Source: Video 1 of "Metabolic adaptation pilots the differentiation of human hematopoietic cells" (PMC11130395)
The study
The authors culture human CD34+ blood-forming cells, isolated from umbilical cord blood, with cytokines. They add drugs against glucose or glutamine use at the start of culture, and test how the cells behave and differentiate.

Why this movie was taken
It gives representative examples of the time-lapse recordings used to follow individual cells. Four panels, left to right, each show one microwell of a PDMS microgrid: CTRL (no inhibitor), 2-DG (2-deoxy-D-glucose, 1 mM, inhibits the first step of glucose use), DON (2.5 µM, blocks glutamine-using enzymes including glutaminase) and AOA (aminooxyacetate, 1.9 mM, inhibits transaminases). Greyscale images, 10X objective, no fluorescent marker described. Inhibitors were added at 0 h; the medium was not changed. One image every 2 min; printed clock from 00h00 to 159h21; played at 20 frames per second. Two kinds of arrow mark notable events such as cell death and division; which is which is not stated. A very brief interruption comes from lens fogging. No scale bar.

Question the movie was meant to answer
How do survival, division and shape of the cells compare over time among the four conditions?

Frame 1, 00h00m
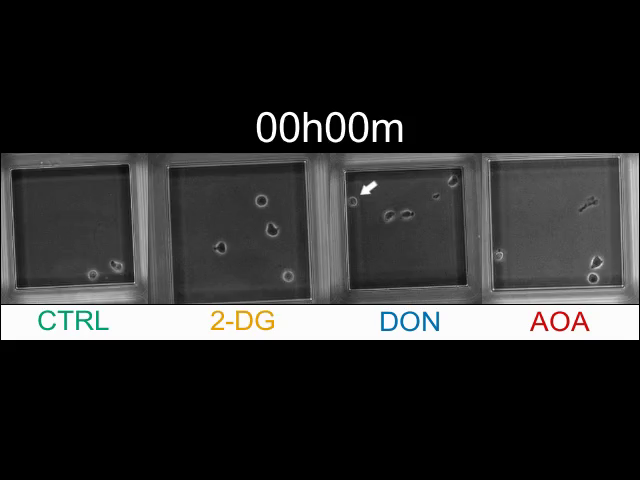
These are human cord-blood CD34+ cells, a mixture of blood stem and progenitor cells, confined in small groups so each cell's fate can be followed. Most such cells are known to be quiescent when isolated; cytokines push them to grow, enter the cycle and start choosing lineages, with the first division usually taking a day or more. That growth needs glucose for glycolysis and pentose sugars, and glutamine for nucleotide nitrogen and, via glutamate, the TCA cycle. 2-DG hampers the first use of glucose, DON blocks glutaminase and the amidotransferases that make nucleotides, and AOA blocks transamination, including glutamate to α-ketoglutarate and aspartate synthesis. The experiment asks which of these supplies survival, division and shape depend on.

At time zero the drugs have had no time to act, so differences between wells reflect the starting cells. The wells hold only about two (CTRL) to five (DON) cell-like bodies. Some cells are round, with the bright phase halo of intact cells; others are already drawn out or pointed, in the AOA well for example, suggesting polarised, motile cells. The thin, halo-free strand there is probably debris. The small, pale round body arrowed in DON may be a dying cell, but one frame cannot show that.

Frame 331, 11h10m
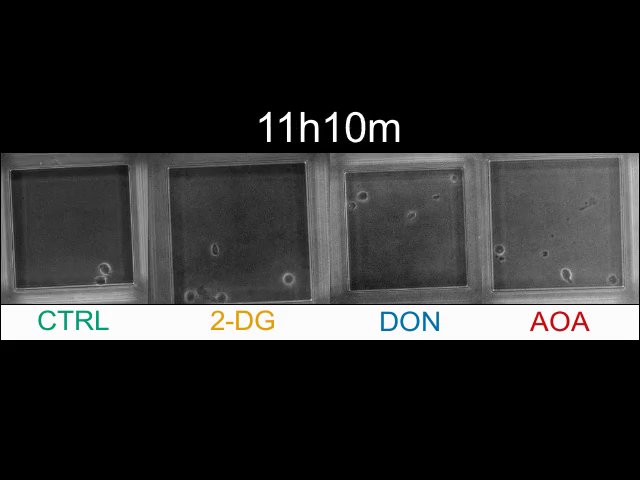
Some cells die within hours while the survivors prepare for division: cell number does not rise in any well, as expected for cells leaving quiescence. In 2-DG, one crawling cell turns lumpy where a short arrow points at 02h43m, and by 03h32m it is a small, bright, smooth ball with a dark speck nearby. It then stays fixed on that spot, its outline changing but never moving, so it has probably died. Energy stress could contribute, but so early a death may also reflect isolation damage. Two other 2-DG cells keep crawling and reshaping, and the fourth stays round and nearly in place; mitochondria and remaining glycolysis probably supply their ATP. Both CTRL cells crawl, changing from round to pointed, and end side by side.

Two of the three AOA cells also appear to die. The one arrowed at 03h48m rounds up and becomes a pale body in its corner, and the one arrowed at 07h37m stays by the wall with small dark fragments beside it, possibly apoptotic bodies. The third leaves its round shape and crawls.

In DON, two cells keep moving. The arrowed body stays pale and fixed for 11 hours, strengthening the dead-cell reading, but it looked that way before the drug could act. These short white arrows therefore probably mark death.

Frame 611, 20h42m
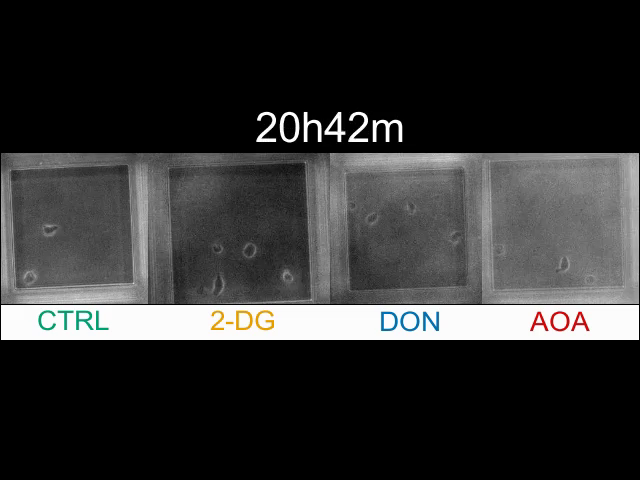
The motile cells keep exploring their wells, still without a clear division at 20h42m, in line with the slow first cycle of formerly quiescent cells. The two CTRL cells part, meet again in the opposite corner, then separate, so contact is brief.

One 2-DG cell crosses much of its well between 16h and 19h and returns, so its actin machinery still has enough ATP. A second crawls along the lower wall, and the third stays round and nearly in place, with a bright halo. The cell that collapsed at about 3 h stays on the same spot as a small round body, even when a crawling neighbour touches it near 17h, which supports death rather than rest.

In DON, a third body shows itself alive: it moves in and out of its corner from about 16h and then travels down the wall, so three cells are active, while the pale wall body stays fixed.

In AOA, the pale corner body is not fixed as I said: from about 14h it shifts beside the crawling cell, which may push or drag it, or it is still alive. Hazier contrast, perhaps from fogging, makes fading there unreliable as evidence of death.

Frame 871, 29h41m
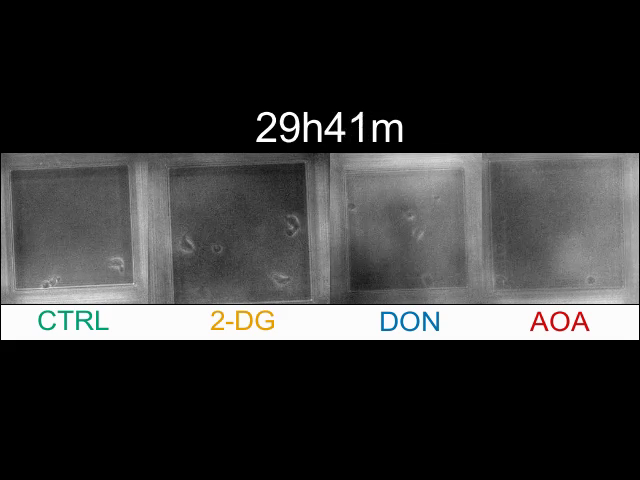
One of the two untreated cells now dies, showing that death here does not require metabolic blockade. In CTRL this cell leaves the side wall at about 27h and still crawls and changes shape at 27h47m, but by 28h03m it is a cluster of small round bodies below the short arrow, and only small remnants remain at 29h41m. Collapse into fragments within about a quarter of an hour fits apoptosis, perhaps after isolation stress or insufficient survival signalling, and supports reading short white arrows as death. Its companion still moves.

No well gains cells, so divisions have not visibly begun. Three 2-DG cells keep roaming and elongating, including the one that had stayed round and nearly in place, while the small dead one remains fixed. In DON, three cells survive: one stays near the upper centre as another comes alongside by 29h41m, so blocking glutamine use has not abolished motility.

In AOA, the crawling cell crosses to the opposite corner by 23h41m. The pale body it leaves behind stops shifting, so its earlier movement was probably passive and death is again the better reading.

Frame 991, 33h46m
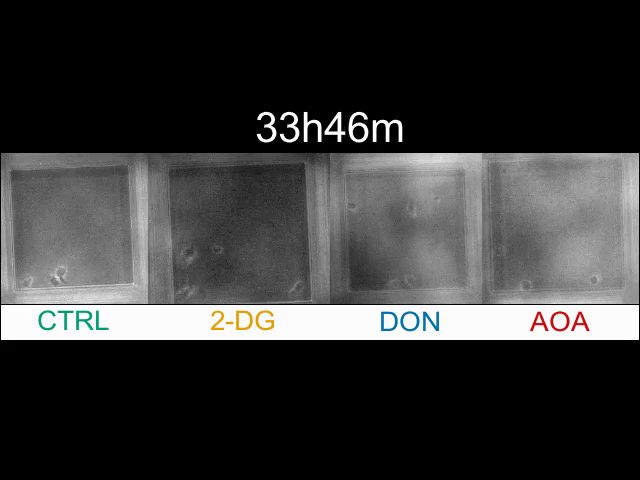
The surviving cells keep patrolling and reshaping within minutes to tens of minutes, with no clear division in any well at nearly 34 h. In AOA the crawling cell leaves its corner, is stretched with a thin tail at 31h35m, visits the side wall beside the older remains at 32h24m, is round at 32h57m and then settles at the bottom wall. Rounding can precede mitosis, but it stays single, so this is probably a motility pause. Transaminase inhibition therefore has not disabled its actin machinery, while the round body in the other corner never moves.

The surviving CTRL cell crawls to its dead neighbour's remnants, which then separate and shift, probably pushed or dragged by contact; engulfment cannot be seen. Three 2-DG cells roam and repeatedly change partners. One touches the fixed fourth at 31h35m without displacing it, suggesting that body is stuck down. In DON, two cells end side by side at the bottom, but they arrived separately and are not newborn daughters.

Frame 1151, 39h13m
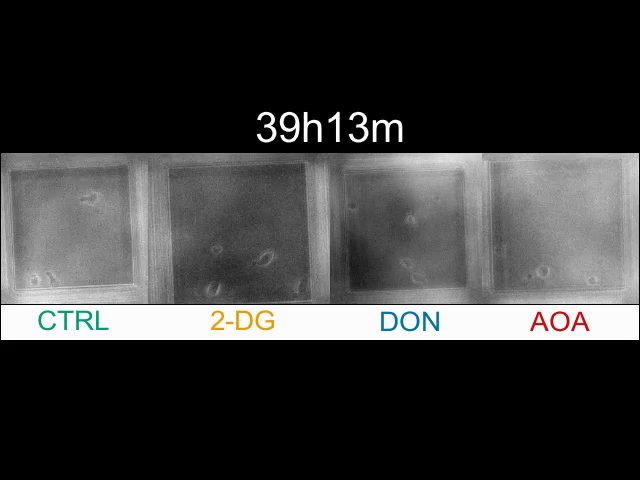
Cell growth and motility, rather than division, still dominate: every surviving cell can be accounted for without newborn daughters at 39h13m. In CTRL, the lone survivor leaves its companion's remnants, visits the opposite bottom corner by 36h30m, returns to the side wall and then crosses to the upper well between 38h08m and 39h13m. The remnants stay behind as two small bodies, so their earlier shift was passive and the survivor is not clearing them.

Three 2-DG cells keep roaming, pairing and separating, while the fourth remains fixed. In DON, the two lower cells part, travel to the side wall and end side by side again, a re-encounter rather than division. The upper-centre cell instead changes shape in place, becoming compact by 39h13m; it may be firmly attached or stressed. In AOA, the crawler flattens in the left corner, heads toward the inert round body between 37h35m and 38h24m but stops short of it, then moves away and rounds up with a small dark particle nearby. Rounding alone does not show mitosis. Drug-treated cells thus still fuel actin-driven movement, probably using remaining nutrient routes.

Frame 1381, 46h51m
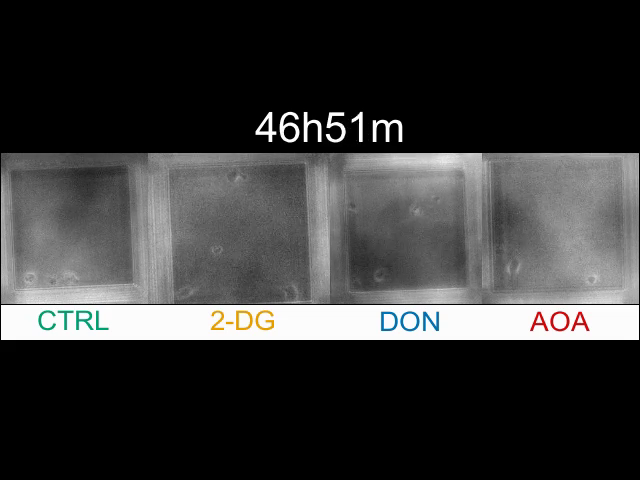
The survivors are spending a second day on migration without visible division: each well keeps the same count through 46h51m. In other work, cord-blood CD34+ founders first divided between 35 and 80 h, at a median of 58 h (PMC5531424), and the untreated cell has not divided either, so a drug-induced delay cannot be inferred.

The CTRL cell revisits its companion's remnants by 40h18m, patrols the opposite wall from 43h02m to 45h45m, and is back near them at 46h51m. The remnants shift slightly around its visit but persist, so clearance is still not seen.

Three 2-DG cells still traverse their well, one reaching the top wall by 46h51m, so ATP supply remains sufficient for crawling. In DON, two cells roam, one ending faintly beside the wall, while the upper-centre cell reshapes almost in place, probably from stronger adhesion.

The AOA crawler comes alongside the inert body at 40h51m, then crosses back and stays around the opposite lower corner from about 43h, stretching very thin at 44h24m before shortening again. Its paired bright edges at 46h51m probably outline one elongated cell, though two adjacent cells cannot be excluded.

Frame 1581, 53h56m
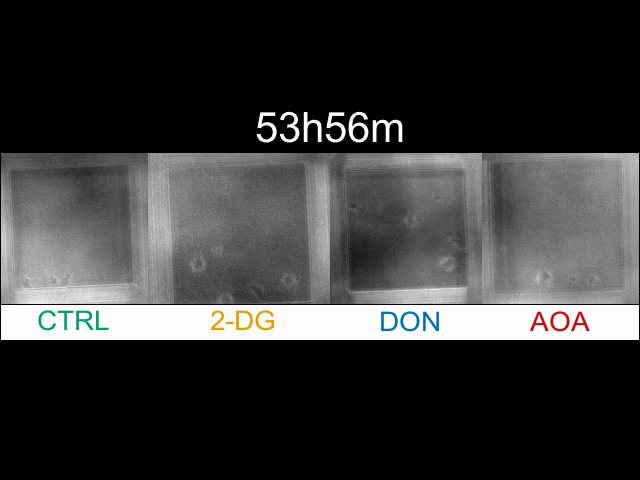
The first cells have probably now left their slow first cycle and divided, in CTRL and, soon after, with glucose use hampered. The CTRL cell crosses its well to the far corner and sits there, large and rounded, under a long arrow from 49h18m to 50h39m. From 50h56m a pale body and a dark one lie there together, and by 52h01m one crawls away along the bottom wall while the other stays in the corner. Two bodies from one, the traveller still reshaping, fit division better than fragmentation, though fog hides the cleavage.

In 2-DG, a cell settles at the bottom wall, rounds up under a long arrow from 50h23m, and two cells lie there by 52h34m. At 53h56m four active-looking cells accompany the fixed body, instead of three, so residual glycolysis and mitochondrial fuels probably met the costs of mitosis. Both arrows are long and thin, unlike the short ones on dying cells, so the two styles probably separate division from death.

In DON, three cells keep moving or reshaping without a clear gain. The AOA crawler also remains active; a small dark particle shifts toward the inert body, probably drifting or carried as debris.

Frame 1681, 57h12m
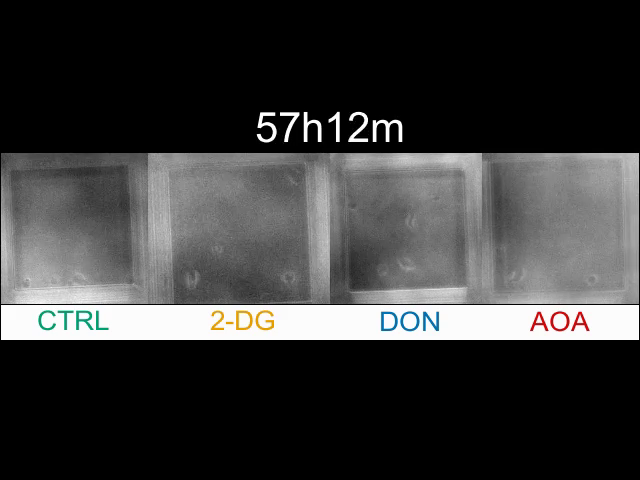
The 2-DG well's extra cell behaves like a viable cell, which strengthens the reading of division: three bodies move independently while a fourth haloed cell stays almost in place. One climbs from the lower side wall to the top corner between 55h01m and 57h12m, so actin-driven migration remains fuelled after the probable mitosis. One rover is unclear at 57h12m, probably hidden by the wall rather than lost.

In CTRL, the two products of the probable division behave differently. One is bright and mobile, shuttling along the bottom wall between the corner and the old remnants; at 56h06m the two lie far apart. The other stays in the corner, its pale rim coming and going at 55h17m and 56h06m, so it may be alive but resting there. Two living daughters are therefore plausible, though the dark corner is hard to read through the fog.

The three DON cells show no gain: two roam and touch while the central cell contracts and elongates in place, perhaps strongly adherent. In AOA, the crawler visits the inert body, reaches the opposite wall by 56h39m and turns back, still single, so motility persists without visible division.

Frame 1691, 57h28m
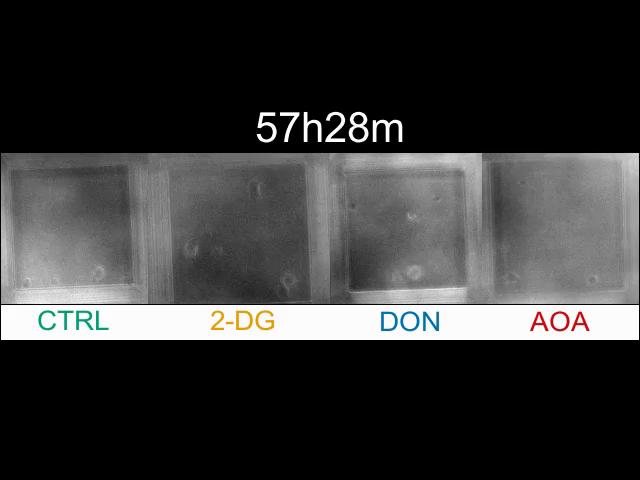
The 2-DG cells can still move fast, despite more than two days with glucose use hampered. Within 16 minutes, the cell low beside the left wall climbs about two cell widths, level with the small fixed body. Another, probably the one from the top corner, travels somewhat farther along the upper well. The fixed body does not respond. Only three haloed cells are clear, so the missing fourth still needs to reappear to confirm the gain from division.

In DON, one of the two lower cells changes from a curved, crawling shape to a large, bright, round one, with its fainter neighbour alongside. It was also round at 56h55m, so repeated pauses in crawling fit better than mitotic rounding, though partial overlap of the two is possible. The central cell also contracts again in place.

In CTRL, one round, mobile cell moves away from the two small remnants toward the corner, where a dark body remains. That body could still be the second daughter, but its state cannot be told through the fog. The AOA crawler shortens near its corner and remains single.

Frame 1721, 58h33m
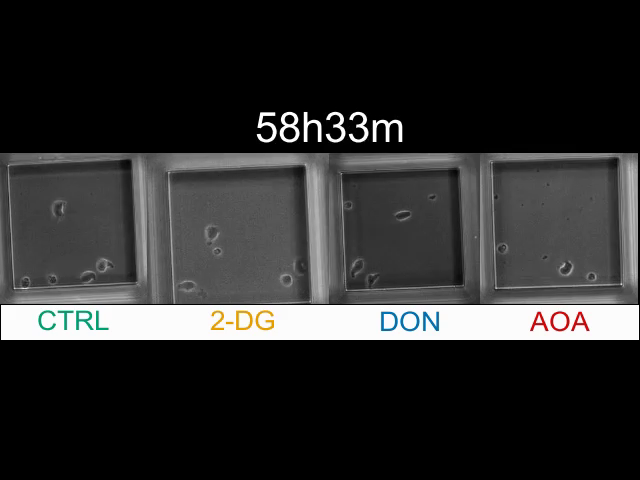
The untreated well has clearly gained cells. As the fog clears, CTRL holds three active cells beside the two fixed, granular remnants. Two separate from the lower corner while the third crosses from the side wall into the upper well, so they are independent living cells rather than fragments. The corner division at about 50 h would give two of them. The third would need a second division, which is not seen and would come unusually soon; a cell hidden by the fog, or displaced into the well during the interruption, is at least as likely. The crossing cell stretches out with a knob at one end at 58h17m, perhaps a uropod, then shortens into a crescent.

In 2-DG, four active-looking cells accompany the fixed body, supporting the earlier gain. Mitosis therefore appears possible despite partly hampered glucose use.

In DON, two lower cells and the central one remain, so the earlier rounding produced no lasting gain; the central cell elongates in place. The single AOA crawler moves most of the way toward the inert body, so its motility persists without visible division.

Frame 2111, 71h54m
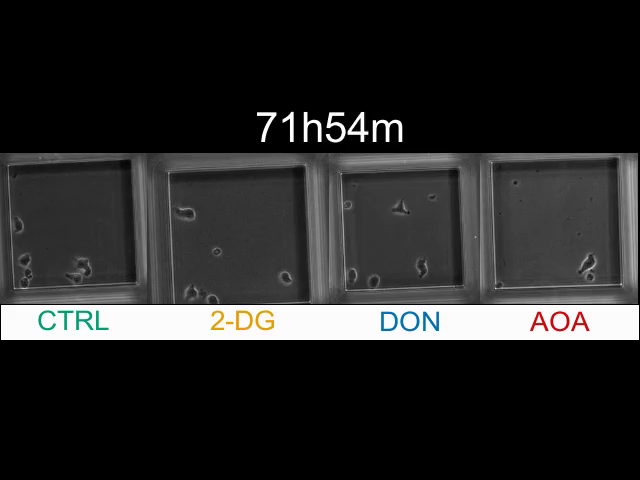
DON-treated cells can evidently complete a cycle. One cell becomes large and round by 67h33m and stays round where it is arrowed at 69h44m; at 70h16m two equal, smaller round cells lie there, and both are crawling by 71h54m, while the central cell and one rover remain elsewhere. The gain from three to four active cells makes this mitotic rounding followed by division, about 70 h after the drug was added. The long arrow again fits a division. Growth despite DON probably reflects incomplete inhibition, reserves or other nucleotide routes, such as salvage.

Untreated cells divide again: one rounds at 67h, stays round under a long arrow, and by 69h44m two round bodies sit beside the old remnants. Four active cells replace three at 71h54m, two of them touching. One remnant has been shifted into the corner beside the other, probably by passing cells.

2-DG keeps four roaming cells, so no further division appears. The AOA crawler visits the far corner and returns to the inert body, still single, and one of the dead bodies is shifted down into a corner. By nearly 72 h its motility persists without proliferation, but one cell cannot prove cycle arrest.

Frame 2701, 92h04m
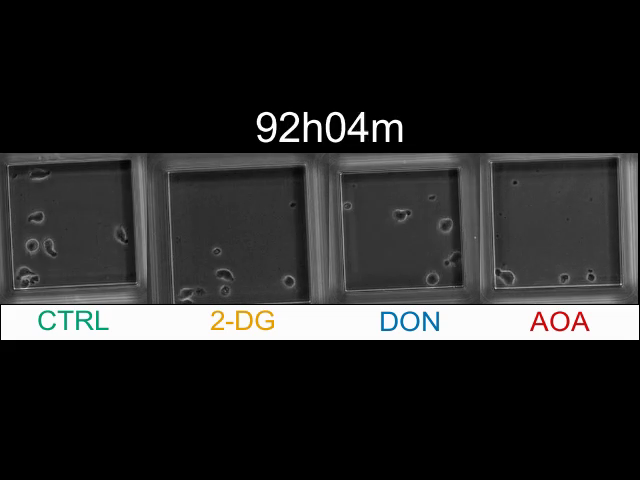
Untreated cells keep proliferating, while the 2-DG well shows gain and loss together. In CTRL, a large round cell under a long arrow at 76h48m is replaced by two at 77h05m, taking four active cells to five; another rounds up at 89h37m and has become two by 90h26m. About six remain at 92h04m, dispersed and reshaping, beside the old remnants.

In 2-DG, a large round cell divides in the lower corner: at 74h54m two lie where a long arrow points, and five active cells replace four. At 78h10m another cell rounds up and sheds small bodies under a short arrow, fitting apoptosis. It drifts to the bottom wall, becomes granular by about 82h and stays fixed, so this is one death rather than two. Four cells remain active through 92h04m. Restricted glucose use may leave too little energy or biosynthetic margin for survival, but untreated cells die too.

DON holds four motile cells without further division. The single AOA crawler reaches the upper well at 85h15m and returns. The small corner body now shifts along the bottom wall, probably pushed or dragged by it rather than being a daughter.

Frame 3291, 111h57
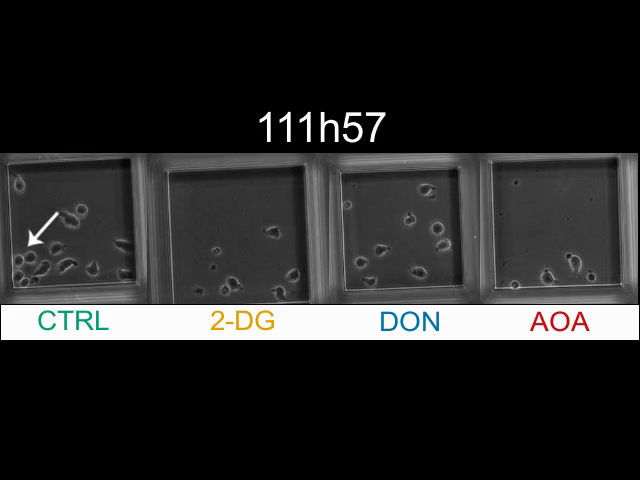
All four wells have now shown division, but at very different times. In AOA, the lone crawler rounds up at 93h42m, is two-lobed at 93h58m and is two round daughters at 94h14m, a caught cleavage; by 101h52m they crawl far apart. In other cord-blood cultures founders divided between 35 and 80 h (PMC5531424), so this division is late rather than blocked, perhaps through slow aspartate supply, though one lineage cannot establish a drug effect.

In DON, all four cells divide once: two next to each other at 93h42m to 93h58m, a third at 96h41m and the central one at about 104h, making eight. Two of these four are founders that had not divided before, so their first cycle was also long, yet reserves or incomplete inhibition still cover nucleotide demand.

CTRL rises from about six active cells to seven by 95h20m, eight by 105h25m and about twelve at 111h57m. Several large round cells at 108h41m are probably in mitosis, and the arrowed pair at 111h57m are probably new daughters.

2-DG holds four motile cells with no gain or loss, beside fixed remains, so its energy or sugar supply may sustain migration better than growth. Many migrating cells trail a knob, probably a uropod, so their polarity machinery still works under every drug.

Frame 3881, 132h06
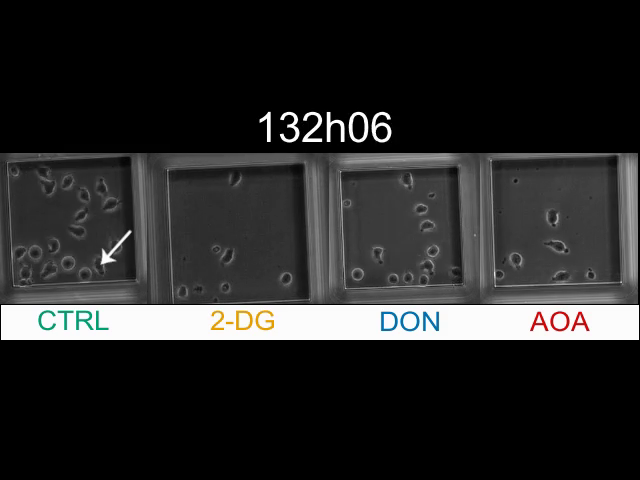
Proliferation continues in three wells, most strikingly under AOA, where both cells divide again. One crawler rounds up at 126h39m and is two at 126h56m; the other rounds in the opposite lower corner and is two by 128h34m. By 132h06 four separate, mostly elongated cells occupy the well, beside the inert bodies. These second cycles took about 33 to 34 h, far shorter than the 94 h wait for the first division but longer than the 20 to 22 h reported for later cycles of untreated cord-blood cells (PMC5531424). AOA may therefore slow cycle entry most and later cycles too, though this is one lineage.

CTRL rises gradually from about twelve cells to about eighteen, its divisions out of step. Large round cells lie among crawlers with trailing knobs; the arrow at 132h06 marks one of the round ones, probably entering mitosis, with an irregular crawler passing beside it.

DON goes from eight to eleven through three divisions between 118h and 121h. A dark cell in the shaded lower corner keeps moving and changing shape, so no loss is evident. Under 2-DG four cells keep roaming with no gain, so migration still outlasts growth there.

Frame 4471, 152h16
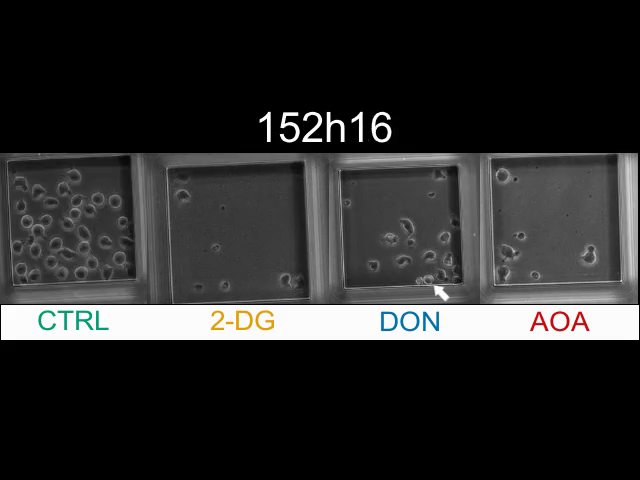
Untreated cells now grow nearly exponentially, from about eighteen to the low to mid thirties in 20 h, though crowding makes counts approximate. The large round cell under the long arrow at 148h43 is probably in mitosis, and two round cells near its site at 152h16 may be its daughters. More CTRL cells are now round and fewer have trailing knobs, perhaps through frequent mitoses or changing differentiation or adhesion; in other work on such cells, round cells gave only round daughters, so round forms accumulate (PMC5531424).

DON rises to about fourteen through three more divisions between 133h44 and 138h38, then stalls as cells begin to die. Short arrows mark shrinking or breaking cells at 146h32, 147h21 and 151h43, and at 152h16 the last is a group of small, bright bodies by the bottom wall. Death now offsets division, perhaps as nucleotide reserves thin out.

AOA keeps four crawlers with no further gain, so its cycles are still slow. They shift the inert bodies, which should not be counted as daughters. 2-DG holds four roaming cells among fixed remains, with neither division nor death, so motility continues without expansion.

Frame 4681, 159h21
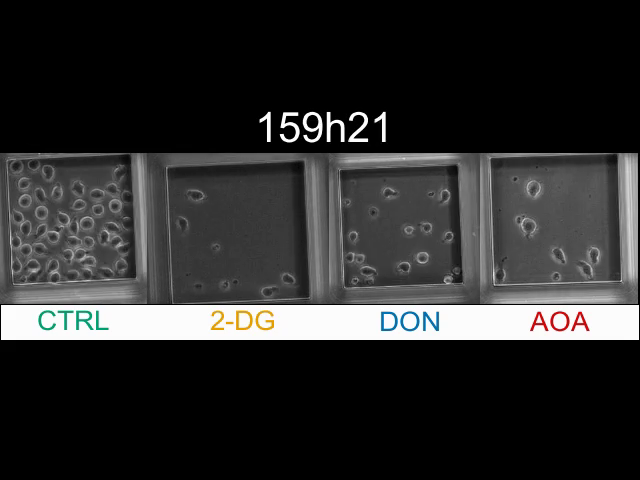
AOA-treated cells now enter another round of division. A large round cell arrowed at 155h48 is two by 156h04, another arrowed at 156h54 is two by 157h10, and four crawlers become six by 159h21. These cycles took about 28 to 30 h, a little shorter than the one before, so the long first delay remains the main lag, and reserves or residual transamination apparently sustain later cycles. AOA cells also round up larger before dividing than CTRL or DON cells, by about a sixth in diameter, as if they grew longer between divisions.

Untreated cells keep dividing asynchronously, from the low to mid thirties to roughly 45. Large round cells are arrowed at 154h43 and a close pair, probably daughters, at 155h48; crowding has not visibly stopped them.

DON stays near a dozen active cells. The bright, compact bodies by the bottom wall persist as others roam, while a round cell arrowed at 159h04 is replaced by a small pair at 159h21, so loss still roughly offsets gain.

2-DG keeps four mobile cells, neither dividing nor dying. Across these wells, partly restricted glucose use costs population growth most, yet motility survives every drug; single wells with unequal starting numbers cannot establish effect sizes.

